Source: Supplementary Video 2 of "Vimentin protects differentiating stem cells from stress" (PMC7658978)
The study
The authors ask what vimentin, a cytoplasmic intermediate filament protein, does in mouse embryonic stem cells (R1 line) as they differentiate, with and without stress, using vimentin knockout cells and live imaging.

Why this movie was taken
To follow vimentin in living cells over a long period that includes cell division. Cells carry two lentiviral markers: an RFP-tagged anti-vimentin chromobody (red), which reports vimentin, and H2B-IRFP, which reports chromatin and so marks nuclei. The legend says H2B is shown in white, but in these frames it is blue. No stress treatment or knockout is mentioned. The legend says only "cells"; the paper's methods list mouse embryonic stem cells and mouse embryonic fibroblasts, so the exact type is unsure. One panel, 432 by 488 pixels, 439 frames, stated to be 10 min apart. No clock or scale bar is visible in the first and last frames. The legend mentions cell labels (such as C1, D1), also not visible there.

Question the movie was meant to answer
Where is vimentin in the cell, does this change over time, and how is it distributed between daughter cells when a cell divides?

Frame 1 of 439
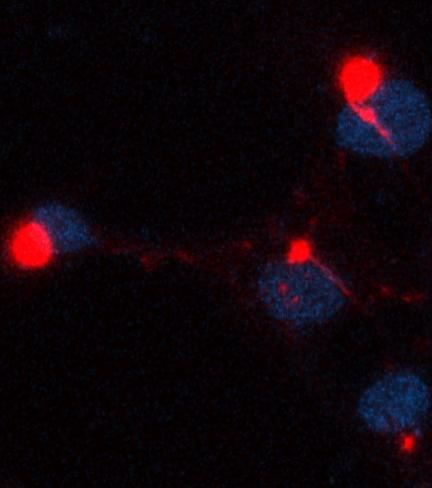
These cells carry vimentin, an intermediate filament protein whose subunits assemble into flexible, non-polar filaments. In other cultured cells, motors move vimentin along microtubules, spreading it as a network or, when dynein-driven transport dominates, gathering it beside the nucleus near the centrosome. Vimentin also cages aggresomes, where misfolded protein collects, and mitotic kinases remodel its filaments so the cell can divide. The movie asks whether a cell's vimentin stays in one place over about three days, and whether daughters share it evenly.

At the start, all four cells are in interphase, with rounded, finely textured H2B-marked chromatin and no condensed chromosomes. Each concentrates its vimentin in one compact body against one side of the nucleus, so the cells are already polarised. The amount varies: two cells hold large bodies, the other two smaller ones. Some vimentin remains filamentous, since strands run from the body across or along the nucleus in two cells, and faint, patchy signal trails through what are probably thin cytoplasmic extensions. The small spots over the central nucleus could be vimentin above or below it, or chromobody inside it.

The bodies probably sit at the centrosome, possibly as aggresome-like deposits, but neither is labelled. Overexpressed chromobody could also clump or bundle filaments.

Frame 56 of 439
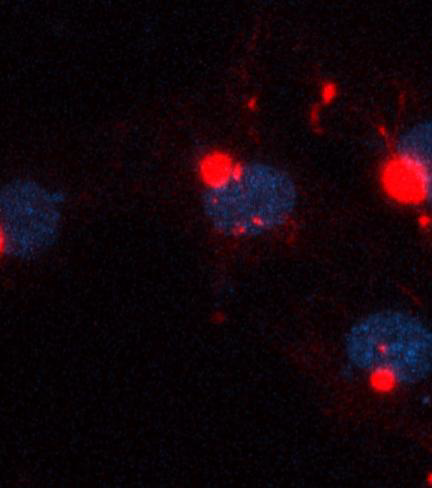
Over about nine hours, the cells keep vimentin in a single dominant body beside the nucleus while smaller pieces exchange places around it. In the upper-right cell, the strand crossing the nucleus shortens and thickens into a stub within about three hours, then is no longer distinct from the body, so filaments were probably drawn in. That body later lies on a different side of the nucleus, meaning that the body, the nucleus or both have turned as the cell migrated.

The central cell loses its strand, and its body enlarges. Small vimentin clusters gather around the nucleus and near the body midway, then become fewer, which fits dynein-driven delivery and fusion, though new synthesis or a focus change could contribute. Spots over its nucleus keep changing and resemble those at the rim, favouring vimentin above or below it over chromobody inside. Separate pieces also appear far from the nuclei, so collection is incomplete.

No visible nucleus shows condensed chromosomes, so inheritance remains untested. The lower-right cell leaves view; the one there now may be another.

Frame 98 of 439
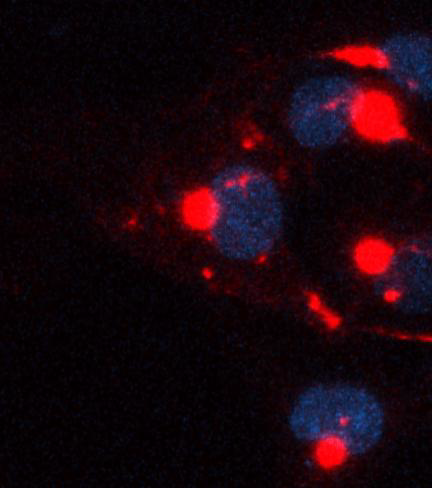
The upper-right cell divides and shares its vimentin unevenly. About 80 minutes before its chromatids separate, a detached cluster docks on the vimentin body as a side lobe. The chromatin then condenses and reaches two compact, parallel anaphase plates within about an hour, and the upper daughter nucleus has decondensed 70 minutes later. The body persists as a dense mass with its lobe and a tail, so the division does not require its complete disassembly. It lies at the edge of the metaphase plate and then across the gap between the anaphase plates, rather than at a spindle pole, so it has probably loosened from the centrosomes.

Ten minutes after separation, the round body sits with the lower daughter, while the upper one keeps the newly docked lobe and some strands, which gather into a smaller wedge. The compact core therefore goes whole to one side, but a recent addition can part from it. The lower daughter is briefly out of view; the nucleus that returns there with a large round body is probably the same cell.

The undivided central cell keeps its body as it shifts around the nucleus, while strands reappear over the chromatin, so filaments still exchange or re-form.

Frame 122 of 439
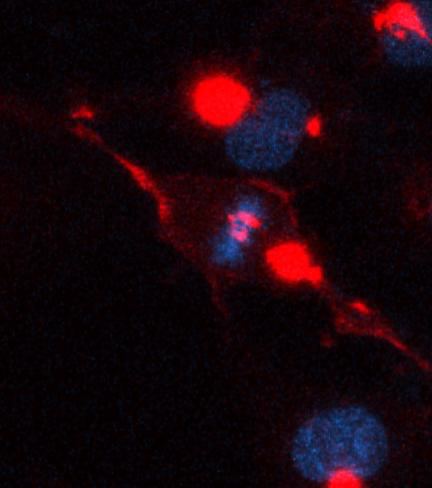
The central cell enters mitosis with its vimentin body intact. Its chromatin changes from an interphase look to a compact plate, probably metaphase, within about 20 minutes, while the body stays dense beside it. Here the body lies to one side of the plate, where a spindle pole would be expected, unlike in the earlier division, so loosening from centrosomes may not be general. That position favours inheritance by one daughter, but the chromatids have not separated.

Beforehand, this cell's strands over the nucleus gathered within about two hours into a central clump, and pieces now overlap the plate, above, below or among the chromosomes. A rod-shaped cluster that had lain apart also fused with the body less than an hour before the plate formed, as in the first division. Faint vimentin signal outlines the cell body and its long processes; probably the cell is rounding and some filaments are loosening, though unbound chromobody could contribute.

The upper neighbour, apparently the large-body daughter, keeps its inheritance compact four hours on, although the body has shifted around its nucleus. The probable sister's smaller mass spreads into strands over its nucleus.

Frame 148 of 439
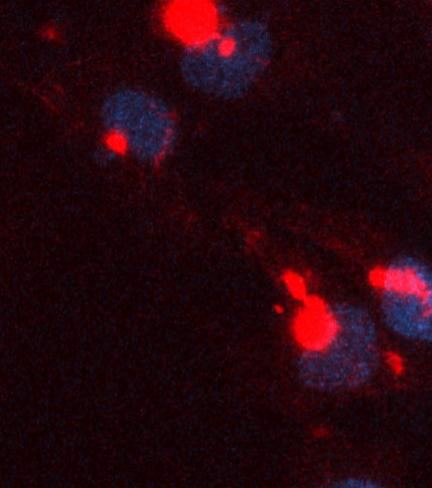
The central cell completes its division and passes its vimentin body whole to one daughter, the second clearly unequal split in this movie. Within 40 minutes the chromatids have separated into two decondensing nuclei, and the body sits on the outer side of the lower daughter, as its place beside the plate predicted. Most of the pieces that overlapped the plate seem to go the same way, while the upper daughter gets only thin strands.

Over the next three to four hours, the favoured daughter's body rounds up and shifts around the nucleus to the side facing its sister, where it meets and partly merges with the leftover clusters. This may follow centrosome repositioning after mitosis, or nuclear rotation. Meanwhile the sister's strands form an arc, then a small compact body beside its nucleus. The daughter can therefore start a new body without inheriting the old one, which fits inward transport, probably by dynein.

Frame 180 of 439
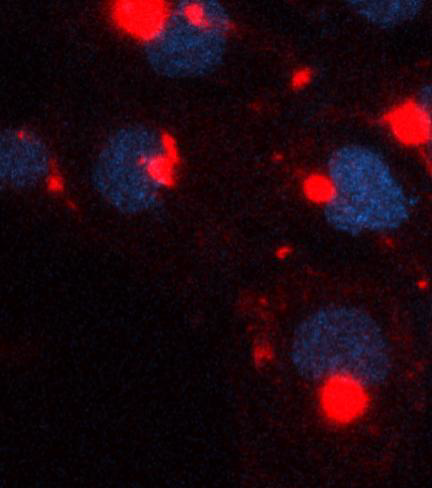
No cell visibly divides in this interval, and the sisters from the last division keep their unequal shares of vimentin for five more hours, so inheritance is not soon evened out. In the favoured daughter, the body takes in the neighbouring cluster within about 50 minutes. A curved strand lies beside it, then one touches it, and neither remains as the body turns from lobed to smooth and round. This fits continuing inward transport and compaction, probably by dynein.

The sister's small body enlarges, gaining a lobe after a long strand appeared near its nucleus. It probably grows from residual filaments, new synthesis or both, though focus could contribute.

The favoured body swings to the nuclear side away from the sister mainly within two hours, then stays; the sister's travels around its nucleus too. Either the nuclei rotate or the bodies follow moving centrosomes.

The neighbouring cell draws a broad patch off its nucleus into one compact body, so gathering does not need a division seen here.

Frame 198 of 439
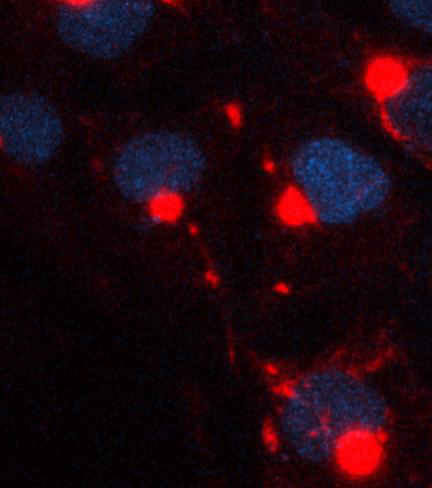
No nucleus shows condensed chromosomes, and the cells keep feeding outlying vimentin into their bodies, this time with deliveries that can nearly be followed. In the middle-right cell, a strand links the body to a distant cluster for at least half an hour. The strand then fades as the cluster comes closer, and within about another half hour the cluster is gone and the body is larger and wedge-shaped. This strengthens the case for inward transport and fusion; dynein on microtubules is probable, but contraction or recoil of the strand could also pull the cluster in.

The middle-left cell, which is the sister that received little vimentin at the last division, rounds its lobed body within about an hour as it moves to another side of the nucleus. Later a faint streak, first seen well away from the body, brightens into beads over about 90 minutes as its near end closes on the body. This is vimentin condensing on the way in, probably along a thin process, so this daughter is still adding to what it built itself.

The favoured daughter keeps its large round body while patches and strands brighten around and over the nucleus, suggesting filament regrowth or incomplete collection, though focus could contribute. One isolated cluster between the cells remains uncollected.

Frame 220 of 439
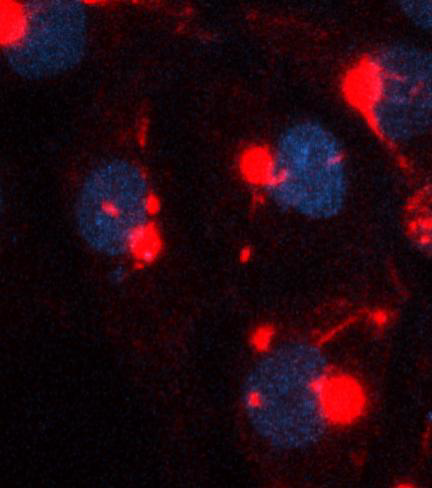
The cells go on collecting vimentin without any visible mitosis, and one delivery looks stop-and-go. In the middle-left cell, the daughter that inherited little, the nearest beads of the incoming strand join the body within about an hour. A separate cluster stays far off for roughly three hours, rounding up, then covers most of the distance to the body in the last 40 minutes. A strand trails behind it, so pulling from the body side is likelier than recoil of that strand. Intermittent dynein transport is a good fit, but neither dynein nor microtubules are labelled. The cluster has not fused yet, and another cluster between the cells remains separate.

The favoured daughter clears its patchy vimentin: those above the nucleus condense into a round cluster, the central ones gather toward the body, and the rim becomes a straight strand tipped by a dot. Its body also moves around the nucleus.

Release may run alongside collection: the middle-right cell gains strands over its nucleus after its body rounds up, and the upper-right body grows a long tail.

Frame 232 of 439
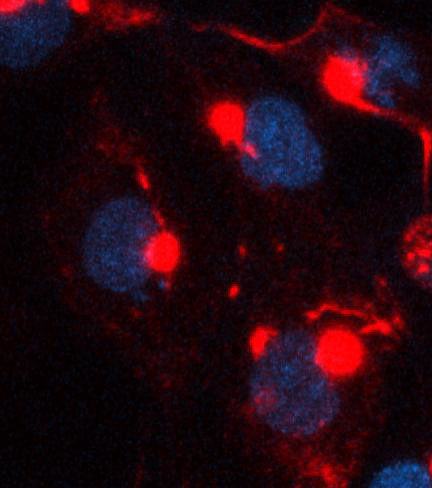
The upper-right cell enters mitosis, the third such entry seen here, with its vimentin body still dense. Its chromatin turns from smooth to coarse, irregular clumps within about 20 minutes, probably late prophase or prometaphase. The strands over the nucleus vanish, while vimentin sharpens into long strands along what are probably thin processes left as the cell rounds up. Mitotic remodelling may therefore act on loose filaments while sparing the compact body.

The other cells keep collecting. In the middle-left cell, the incoming cluster fuses with the body within about 40 minutes. The clump over its nucleus then crosses to the body and joins it within the next 40, leaving a smoother mass. In the middle-right cell, a spot crosses most of the nuclear face in small steps and reaches the body after two hours. This further argues against chromobody inside the nucleus. Its slow progress suggests intermittent dynein pulling, although nuclear rotation could contribute.

The favoured daughter's body shifts around the nucleus as its straight strand becomes wavy, probably buckling under compression or losing tension.

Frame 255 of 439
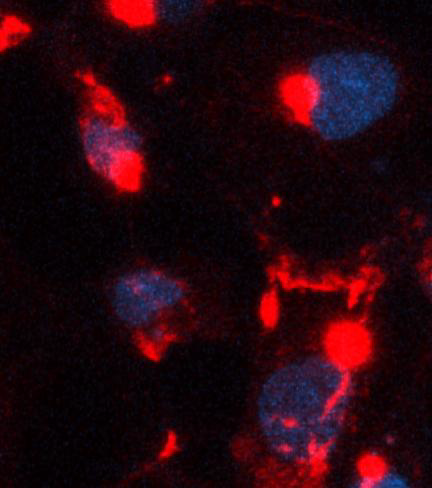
The middle-left cell divides, and vimentin again goes mostly to one daughter. This is the sister that received only thin strands at the division about 21 hours earlier. It enlarged the small body it first gathered roughly fourfold in area, and now passes that body on unequally, so asymmetry can be rebuilt in a daughter that inherited little. Its chromatin condenses into irregular clumps, reaches anaphase within about 40 minutes, and forms two decondensing nuclei 40 minutes later. The body stays dense throughout. In anaphase it lies between the plates, beside the upper one, not at a pole, as in the first division, so it probably need not follow a centrosome to be inherited. The upper daughter takes it, plus strands. The lower gets loose vimentin, partly along a thin process, then gathers a small wedge beside its nucleus.

The upper-right cell had reached anaphase about two and a half hours earlier, with its body on the outer, pole side of one plate. The daughter on that side keeps the body and moves off with it; the other leaves view at once, with no large body beside its visible chromatin.

In the favoured daughter of the earlier division, the nucleus shifts late while the body and overlying vimentin bridge largely hold position. The body therefore seems anchored in the cytoplasm, perhaps through filaments or the centrosome, so some of the earlier apparent circling may be nuclear movement.

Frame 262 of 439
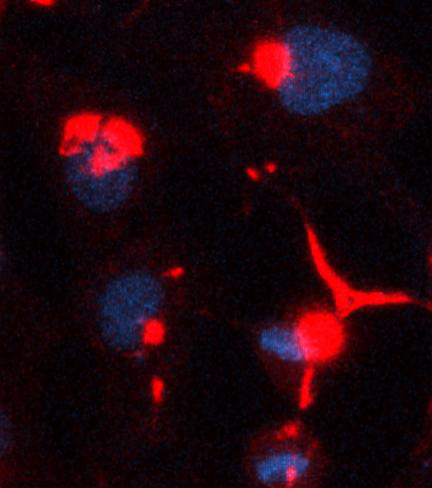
The favoured daughter now divides, about 100 minutes after its sister, and the vimentin body it inherited 23 hours earlier again passes whole to one cell, so a single body can persist through a full cell cycle and two unequal divisions. Its chromatin breaks into irregular clumps within 10 minutes, forms a metaphase plate by 40 and has separated by 60. The body stays round on the pole side of the plate, as in this lineage's previous division, while the patchy vimentin beyond it tightens into a thick Y-shaped bundle, probably along processes left as the cell rounds up.

A strand from the body crosses the plate and spans the gap in early anaphase. Ten minutes later it ends short of small clusters kept by the other daughter. Furrow kinases such as Aurora B and Rho-kinase sever vimentin in other cells and probably act here, though stretching could also break it.

The recent middle-left sisters both gather vimentin: the upper's second mass meets its body as a cap over the nucleus, and the lower's wedge becomes a small compact body.

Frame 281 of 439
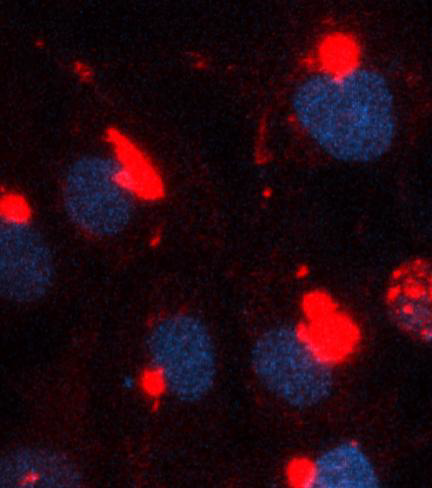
The favoured daughter leaves mitosis by reclaiming the vimentin stretched along its processes. Within 30 minutes its nucleus has decondensed and the long Y-shaped bundle has shortened into thick, kinked arms. These curl against the inherited body over the next hour and merge, leaving a compact two-lobed mass and one fragment outside. Kinking suggests slackening as the cell respreads, with dynein or actomyosin probably drawing the arms in. The lower sister goes out of view; a body-bearing cell later enters there, but its identity is unsure.

The middle-left sisters also consolidate: the upper's cap clears most of the nucleus and narrows into a spindle, while the lower absorbs its outlying clusters, one through a beaded tail that shortens until the body is nearly round. The upper-right nucleus becomes notched beneath its round body, suggesting mechanical pressure or coupling.

A cell now more fully in view has vimentin signal scattered as many clumps across a nucleus-sized area. A similar clumpy area was glimpsed at the same side more than ten hours earlier, so this is probably a lasting state of one cell rather than sudden death. It may hold chromobody aggregates in or on the nucleus, although slow caspase cleavage of vimentin cannot be excluded.

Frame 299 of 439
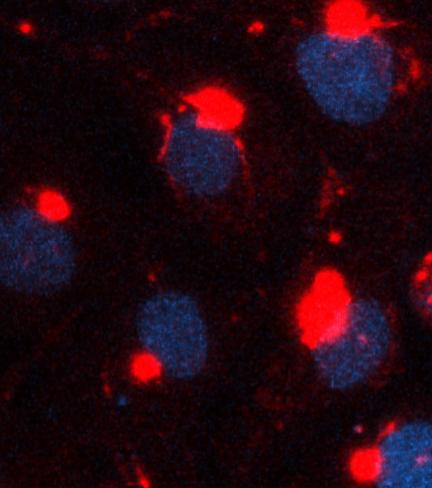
No cell visibly divides, and the cells keep compacting vimentin while their nuclei move relative to the bodies. In the favoured daughter, the body largely holds position while the nucleus swings from one side of it to the other, mostly in the last 90 minutes. This strengthens the case that nuclear movement, probably driven by motors or actomyosin, explains some apparent circling. The body's lobes begin to blend, but the nearby fragment does not fuse. It closes to contact or near contact within about an hour, then over the last 80 minutes moves off again to about half a body's width, so touching need not lead to fusion and vimentin can travel outward as well as in.

The upper middle-left sister shortens its spindle into a wedge, then a rounder body, as its nucleus travels. An outlying cluster follows and reaches the nuclear rim. Dots over the nuclear edge give way to rim strands, probably vimentin sliding or being pulled around the nucleus. Its sister's body enlarges slightly and stays round.

The scattered-clump cell keeps a smooth nucleus with clumps inside its outline, making imminent death less likely and chromobody aggregates in or on the nucleus more plausible.

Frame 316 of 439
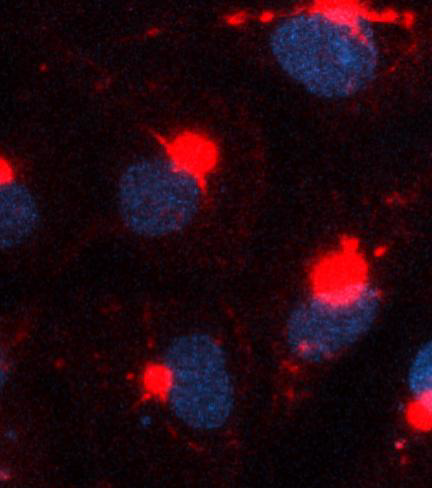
No cell visibly divides in these nearly three hours, and collection proves reversible but inward in the end. Beside the favoured daughter's body, a cluster, probably the fragment that had stayed separate, first moves farther away, to nearly a body's width, as strands bunch around it. It then closes in and joins as a knob within the last hour. That detour fits vimentin being carried both ways, probably outward by kinesin and inward by dynein, with inward transport winning. The body also rounds up from two lobes.

The upper middle-left sister clears its rim strands within an hour and is smooth and round by about two. Two small outlying clusters then pair up and travel together to the body in roughly the last hour, docking as a short tail, while vimentin over the nucleus lines up toward the body and docks as a second tail on its other side. Both tails are therefore arrivals, the first followed over a distance, which again fits inward transport along tracks; a focus change could add to the signal over the nucleus.

The upper-right cell spreads vimentin into a beaded line on both sides of its body, perhaps along processes under tension, although the body is partly out of view. The lower-middle cell keeps its round body as small pieces gather around it.

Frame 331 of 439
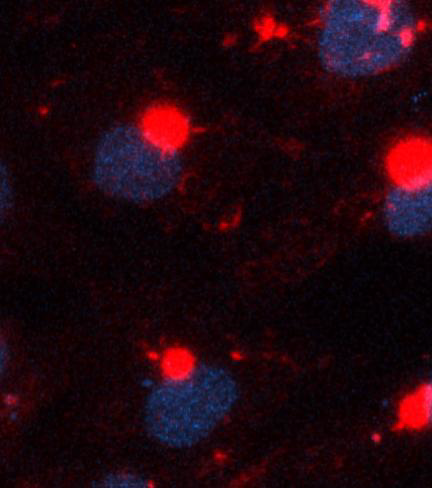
No cell visibly divides, and the favoured daughter finishes one collection as it migrates away. Its knobs blend into the body within about 50 minutes. Vimentin from its trailing end then forms a strand reaching across the nucleus from body to rim, which is gone half an hour later, leaving a smoother body. Inward pulling, probably by dynein, fits best. The body stays largely ahead of the nucleus, as centrosomes do in many migrating cells, while faint filaments trail behind.

The upper middle-left sister absorbs its two docked tails within half an hour, and further faint streaks approach along the same line, probably more incoming vimentin in a thin process.

Collection can also lag: the upper-right cell's beaded line bunches up on one side, and the gap widens as nucleus and body shift away, leaving a cluster with short branches. It may still lie inside this cell's cytoplasm, so nothing shows that the cell has lost it; cell borders are not labelled.

In the lower-middle cell, the nucleus tilts and shifts while the body moves less, again suggesting that nuclear movement contributes to apparent circling.

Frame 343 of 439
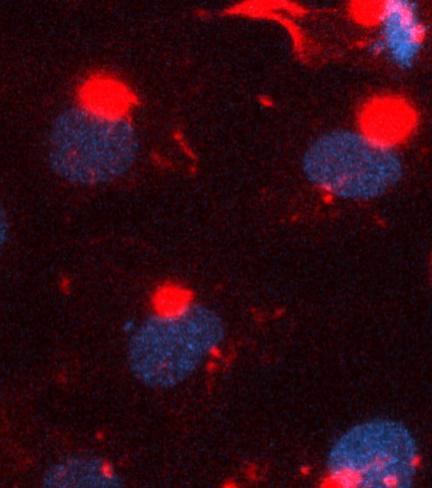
The cell at the upper right enters mitosis and pulls its vimentin into two pools. Its chromatin breaks into irregular clumps within about 10 minutes and forms a compact plate, probably metaphase, an hour later. A dense round body now lies to one side of the plate, where a pole would be expected, and smaller pieces overlap the chromosomes. The body was largely out of view beforehand, so its persistence cannot be judged.

The nearby branched cluster loosens as condensation begins, then becomes a thick, forked bundle along a concave edge, probably as this rounding cell pulls against remaining adhesions, so it appears to lie inside this cell.

In the upper-left cell, the former upper middle-left sister, a cluster closes on the body and appears to touch it within about 40 minutes, fitting inward transport, probably by dynein. In the large-body cell at the right, the favoured daughter back in full view, a cluster reaches the nuclear rim but stalls for an hour opposite the body; the nucleus may obstruct its path.

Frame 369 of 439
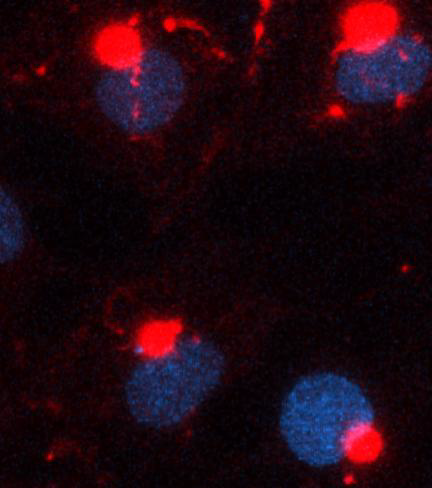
The mitotic cell separates its chromatids about 20 minutes after its plate and keeps its vimentin body on one side. As they part, the body lies along the near daughter's chromatin and sends an arm toward the other, only the edge of which is in view. Ten minutes later the body is compact beside the near daughter, and the tip of the arm is a separate cluster on the far side. The near nucleus decondenses within about an hour and keeps the body. The sister leaves view, so its share cannot be measured.

The right-hand cell, the favoured daughter, solves its stalled delivery by routing vimentin around the nucleus. The cluster opposite the body spreads into a forked patch, moves along the nuclear edge and stretches. It nears the body within about three hours, then becomes an arc joined to it. The nucleus therefore seems to delay collection rather than block it; dynein is probable, though nuclear movement relative to the body may help.

The lower-middle cell briefly grows strands from its body, loses them, then gains a knob as an outlying cluster arrives. A small H2B-marked dot beside this nucleus, probably a micronucleus, ends up against the body. The lower-right cell clears vimentin patches from over its nucleus and now shows one compact body, while the upper-left cell's strand over the nucleus reaches its body, so gathering continues.

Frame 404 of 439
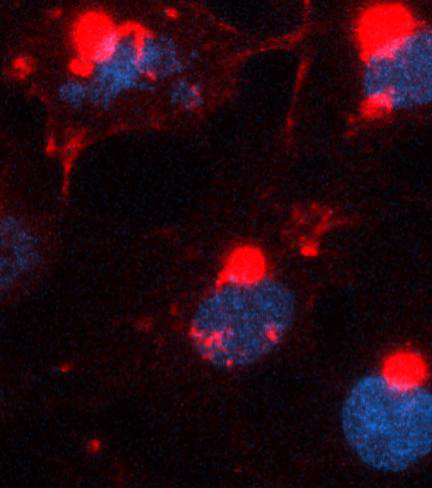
The upper-left cell, the favoured sister from the middle-left division, probably enters mitosis while keeping its vimentin body dense. Its smooth nucleus gives way within about 10 minutes to irregular chromatin with separate outlying pieces, consistent with prometaphase before all chromosomes congress; a faulty division or nuclear fragmentation remains possible. Over the preceding hours, a beaded strand near the nucleus extended, then shortened, and branches gathered over the nucleus and joined the body. They are now reduced to a hook, while vimentin outlines concave cell edges and a forked process, probably as the cell rounds against remaining adhesions.

The lower-middle cell is the other sister of that division, which began with loose vimentin; its body has grown roughly fourfold in area over about 24 hours. It migrates with the body leading. Trailing clusters reach the opposite nuclear rim and overlie it within about two hours, while the right-hand cell's trailing cluster stretches, then catches up with its nucleus. Dynein probably contributes, though retraction of the cell rear could also carry these pieces.

The lower-right body swings a quarter turn within three hours, briefly separating from the nucleus, then largely holds its side, so their coupling is loose.

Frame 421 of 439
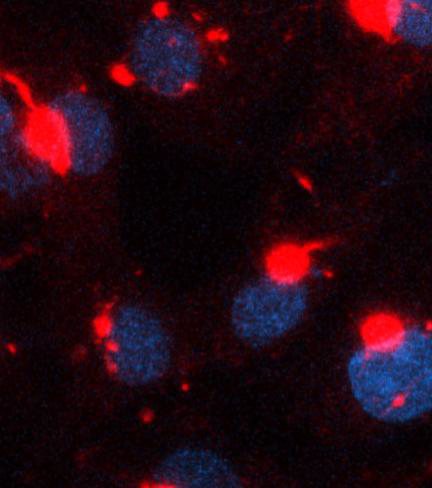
The two middle-left sisters divide within 10 minutes of each other, almost 27 hours after they were born, and each passes its vimentin body whole to one daughter. The upper-left one separates its chromatin into two masses that form rounded nuclei, so its outlying chromatin was probably uncongressed chromosomes rather than nuclear fragmentation. Its body lies beside the gap between the masses and goes to the lower daughter; the upper gets only a small wedge and scattered clusters.

The lower-middle cell, which had to build its own body from loose vimentin, goes from an interphase look to irregular condensed chromatin in about 10 minutes and separates 40 minutes later. Its body stays on the pole side and goes to the adjacent daughter, while clusters on the opposite side go to the sister. A rebuilt body is therefore shared as unequally as an inherited one. Position at mitosis varies, but large compact bodies are not split, probably because their filaments are too tightly bundled to sever.

Afterwards the sister gathers clusters along one nuclear side without yet forming a single body. The favoured daughter's thick tail shortens and thins within an hour, probably vimentin from a mitotic process being drawn in.

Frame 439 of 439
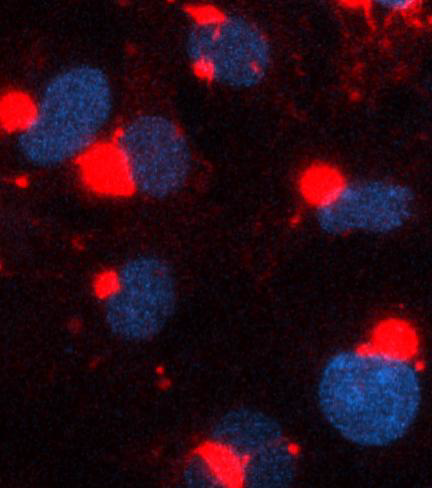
The two sisters that inherited mostly loose vimentin gather it at different speeds. The lower-middle division's sister draws its row of clusters into one compact body within about an hour, while the upper-left division's keeps clusters around its nucleus for two hours, then merges some into an arc and wedge but still holds a second mass. Gathering probably depends on how scattered the pieces start and on the nucleus in their path.

The upper-left favoured daughter absorbs its mitotic tail within about an hour and a half, the lower-middle one in a little over two hours, and both bodies still cover about three times the area of what their sisters hold, so inequality outlasts recovery. The upper-left one's body separates briefly from its nucleus, then regains contact, which again argues for loose coupling. At the upper right, filaments fan out as the body leaves view, so not all vimentin is compacted.

Over three days, the movie supports one mobile body beside the nucleus, passed whole to one daughter while the other builds a smaller one that can grow and be passed on unequally in its turn. Centrosomal position, motor involvement and chromobody effects remain untested.

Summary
Cells gather most of their vimentin into one compact body beside the nucleus and keep it there for about 73 hours, although the body and nucleus move relative to each other. Smaller clusters and strands repeatedly approach the body and fuse with it, usually within one to a few hours (for example around 30–38 h). This fits inward transport, probably by dynein. One fragment came into near contact, moved away and joined hours later, so transport is not strictly one-way.

As cells enter mitosis, loose vimentin rearranges and often lines what are probably processes left by rounding, while large bodies stay dense. Eight separations can be seen (about 13, 20, 39, 42, 43, 57 and two near 68 h); each time the body ends with one visible daughter. In the divisions at 39 and 57 h the sister leaves view at once. The other daughters, when followed, gathered leftovers into smaller bodies or clusters. Two such bodies grew about fourfold in area and were then passed on unequally in turn.

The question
Vimentin sits mainly in one body against the nucleus, with minor strands and clusters elsewhere (frames 1, 180, 331, 439). Its side, shape and size change, but this arrangement lasts. At division, the body passes whole to one daughter and the other receives mostly loose pieces, although a recently docked cluster parted from its body at the first division. Frames 122–148, 232–262 and 404–421 show this best. One lineage links them: a cell divides near 20 h, both daughters divide unequally near 42–43 h, and both daughters of the less-favoured one divide unequally near 68 h.

The movie answers the distribution question clearly for these labelled cells, and only partly for vimentin in general. Overexpressed chromobody might promote clumping, although in another movie of this study cells carrying the same two kinds of marker keep vimentin spread as a filamentous network. It does not show why sharing is unequal.

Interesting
1. One body passed through two successive divisions 23 hours apart, so a lineage may retain old vimentin and perhaps damaged protein; aggresomes in other cells go to one daughter (PMC1750924). Persistence is well supported; cargo is a guess. Photoconvertible vimentin with aggresome and ubiquitin markers, followed by comparing sister fates, would test it. Staining unlabelled cells for endogenous vimentin would check for chromobody effects.

2. Bodies lay at the pole side of some plates but beside the gap between separating chromatids in others, yet stayed whole. Aggresomes elsewhere sat at one spindle pole (PMC1750924), so inheritance here may depend on the body's bulk and position rather than centrosome attachment alone. I am moderately confident, because spindles were unlabelled. Imaging centrosomes and microtubules, with centrosome ablation, would test it.

3. Daughters without the body built their own, in one case within about four hours, and could pass it on unequally one cycle later. Asymmetry therefore need not be inherited; it can be regenerated. I am fairly sure of the gathering and the lineage but not of the mechanism, and growth could come from new synthesis as well as leftovers. Dynein inhibition or nocodazole just after mitosis would test transport; pulse-labelled vimentin would separate old from new protein.

